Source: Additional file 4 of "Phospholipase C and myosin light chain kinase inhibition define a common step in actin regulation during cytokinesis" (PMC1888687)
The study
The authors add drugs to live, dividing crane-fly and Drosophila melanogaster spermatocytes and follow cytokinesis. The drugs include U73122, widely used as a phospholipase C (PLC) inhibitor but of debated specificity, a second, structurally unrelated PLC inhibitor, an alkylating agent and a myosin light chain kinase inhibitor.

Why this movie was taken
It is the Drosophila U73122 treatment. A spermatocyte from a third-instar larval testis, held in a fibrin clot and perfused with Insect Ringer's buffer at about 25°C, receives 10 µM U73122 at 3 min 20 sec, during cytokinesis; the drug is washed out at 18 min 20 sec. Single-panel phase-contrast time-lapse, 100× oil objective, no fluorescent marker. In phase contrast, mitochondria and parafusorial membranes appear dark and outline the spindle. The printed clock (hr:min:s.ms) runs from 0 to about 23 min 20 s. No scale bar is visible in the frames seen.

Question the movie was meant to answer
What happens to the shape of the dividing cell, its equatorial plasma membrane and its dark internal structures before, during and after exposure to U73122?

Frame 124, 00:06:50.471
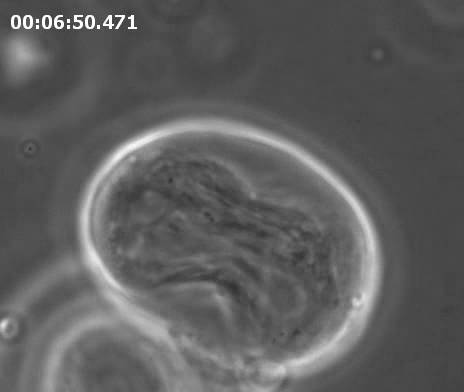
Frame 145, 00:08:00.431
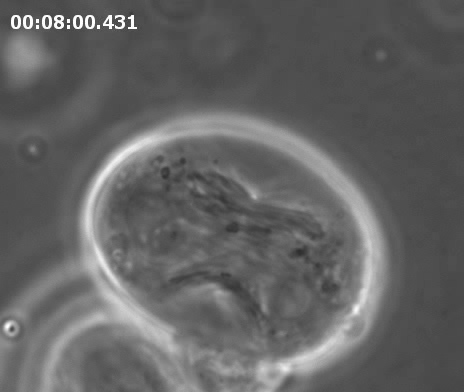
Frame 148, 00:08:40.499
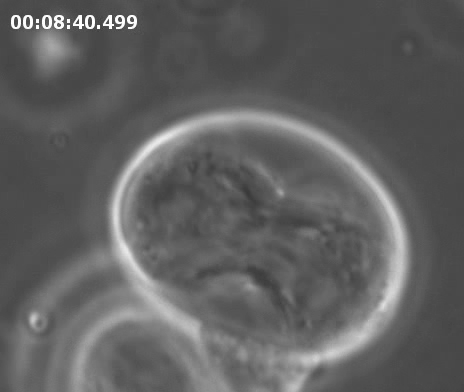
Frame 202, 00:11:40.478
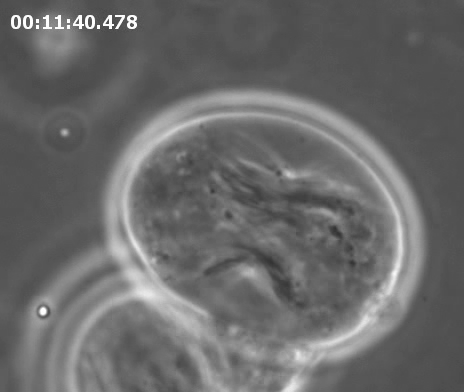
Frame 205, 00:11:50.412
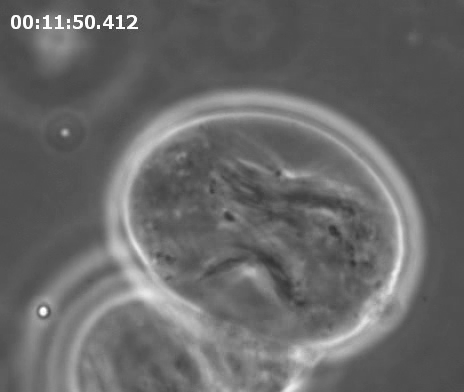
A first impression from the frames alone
The internal waist outlives the furrow and tightens without a plasma membrane furrow outside it. Frames show the sheath keeping a free-side kink and a neighbour-side concavity after the equatorial membrane becomes convex. In matched focal planes (earlier notes) the waist narrows by roughly a sixth from 6:50 to 12:00, then holds to the end. In the sheets the neighbour-side profile also changes from a smooth arch (frames 118-130) to a sharper, angular peak (frames 235-271, 376, 412). A passive imprint should relax or freeze, not sharpen. Inference: a detached actomyosin remnant, bundling central-spindle microtubules or pressure from the clear cytoplasm could act on the sheath while uncoupled from the membrane. This would separate loss of membrane anchorage from loss of contractility.

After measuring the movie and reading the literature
Internal waist tightens after the cleavage furrow relaxes
In one drug-treated fly sperm-precursor cell, the pinched waist of mitochondria and membranes stayed after the outer furrow relaxed and narrowed by roughly a tenth over about five minutes, a behaviour that the source paper already states.

The cause of the tightening is untested here: the movie is a single phase-contrast plane of one cell, with no myosin or tubulin label. What can be settled is whether the tightening is there and whether it is new. It is there, modestly, in 1 of 1 measurable cell, and it is not new.

Drosophila spermatocytes carry a sheath of mitochondria and parafusorial membranes around the spindle, pinched along with the cell during cleavage. Here the outer membrane springs back between about 6:30 and 6:50, yet the sheath keeps a cusp on the free side and an arch on the neighbour side to the end. In a second cell, with the unrelated inhibitor ET-18-OCH3, the membrane widens from 187 to 210 pixels while the internal lines barely move. So persistence is seen in 2 of 2 fully regressed Drosophila cells. The second movie stops too soon to test tightening. ML-7 regresses only partly; the upper NEM cell and the untreated cell keep their furrows.

Refocusing alone changes the waist by about 14 pixels, as much as the claim. I therefore paired early and late frames by the image of a bead outside the cell and the halo width. All 18 early frames are wider than their late partners, by 8.9 pixels on average, about 9%. Comparing the middle with the end of the movie gives 0.2 +/- 0.9 pixels, so the waist has stopped changing by about 12 minutes, and washing does nothing. At the cell-rim plane the fall from the first released frame is 14%.

Some measurements go the other way. In the brightest-bead plane, sampled only from about 10:20, the trend is weak (p=0.08). The sharper arch is not above the noise of the null comparison, and the striking late frames 256-271 are focus drift that reverses at 289. The bead marks depth in the field, not in the cell, so slow roll or sinking is not excluded.

Compaction of a pinched, self-supporting sheath as the cell rounds is my preferred reading, by inference. Sheath-bound myosin is possible, since phosphorylated light chain stays on these membranes, but it is diffuse and no equatorial ring remains.

The paper states that the structures 'remained constricted... and often underwent continued constriction of several micrometres' and cites Fig 2D, which is this cell. It gives no waist plot and no mechanism for it. Ring-anchoring work (PMC11050551) and cortex-spindle coupling work (PMC3758542) make the uncoupling unsurprising. What remains new is one cell's numbers.

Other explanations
1. Residual actomyosin on the sheath. For: paper reports phospho-Sqh staying with mitochondria/parafusorial membranes. Against: diffuse, no equatorial phospho-Sqh or F-actin left, authors infer loss of contractility. About 20%.
2. Depth effect: cell roll, sinking or flattening changes the section. For: refocus shifts width ~14 px; bright-bead plane shows little trend; free-side cusp fades late; the bead is outside the cell and marks depth in the field, not in the cell. Against: 18 of 18 matched frames, null 0.2 +/- 0.9 px. About 20% as the main cause.
3. A frozen imprint only. Against: same matched test. About 5%.
'A passive imprint should relax or freeze, not sharpen' does not exclude passive compaction, and the sharpening itself is not above the null. Loss of anchorage versus loss of contractility is not separated by this movie.

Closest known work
PMC1888687 (opened): nearest; same cell, persistence and continued constriction stated. Left as new: only one cell's numbers (~9-14%, plateau by ~12 min), smaller than the 'several micrometres' stated.
PMC11050551 (opened, passages): Sar1-depleted Drosophila spermatocytes; ring proteins dissociate from the membrane and the furrow regresses. Differs: genetic, ring markers, no organelle waist in passages read.
PMC3758542 (opened, passages): Syndapin mutant spermatocytes with a large cortex-spindle gap. Differs: mutant, tubulin marker, no post-regression tightening in passages read.
Source references 9 and 10 (earlier U73122 work) not opened.

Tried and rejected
Raw equatorial kymograph: dominated by refocus steps and the 145-148 field shift. Halo width alone as depth proxy: sign-ambiguous. Ellipse-fit rotation: unstable out of focus, fixed 20 deg axis used. Furrowed frames 112-118 as the bright-plane baseline (used in my first version): withdrawn, since the cusp there is still the furrow. Arch sharpening: withdrawn, within the null. Post-regression tightening in S6: movie too short. Literature searches: no separate report found of organelle constriction after furrow regression.

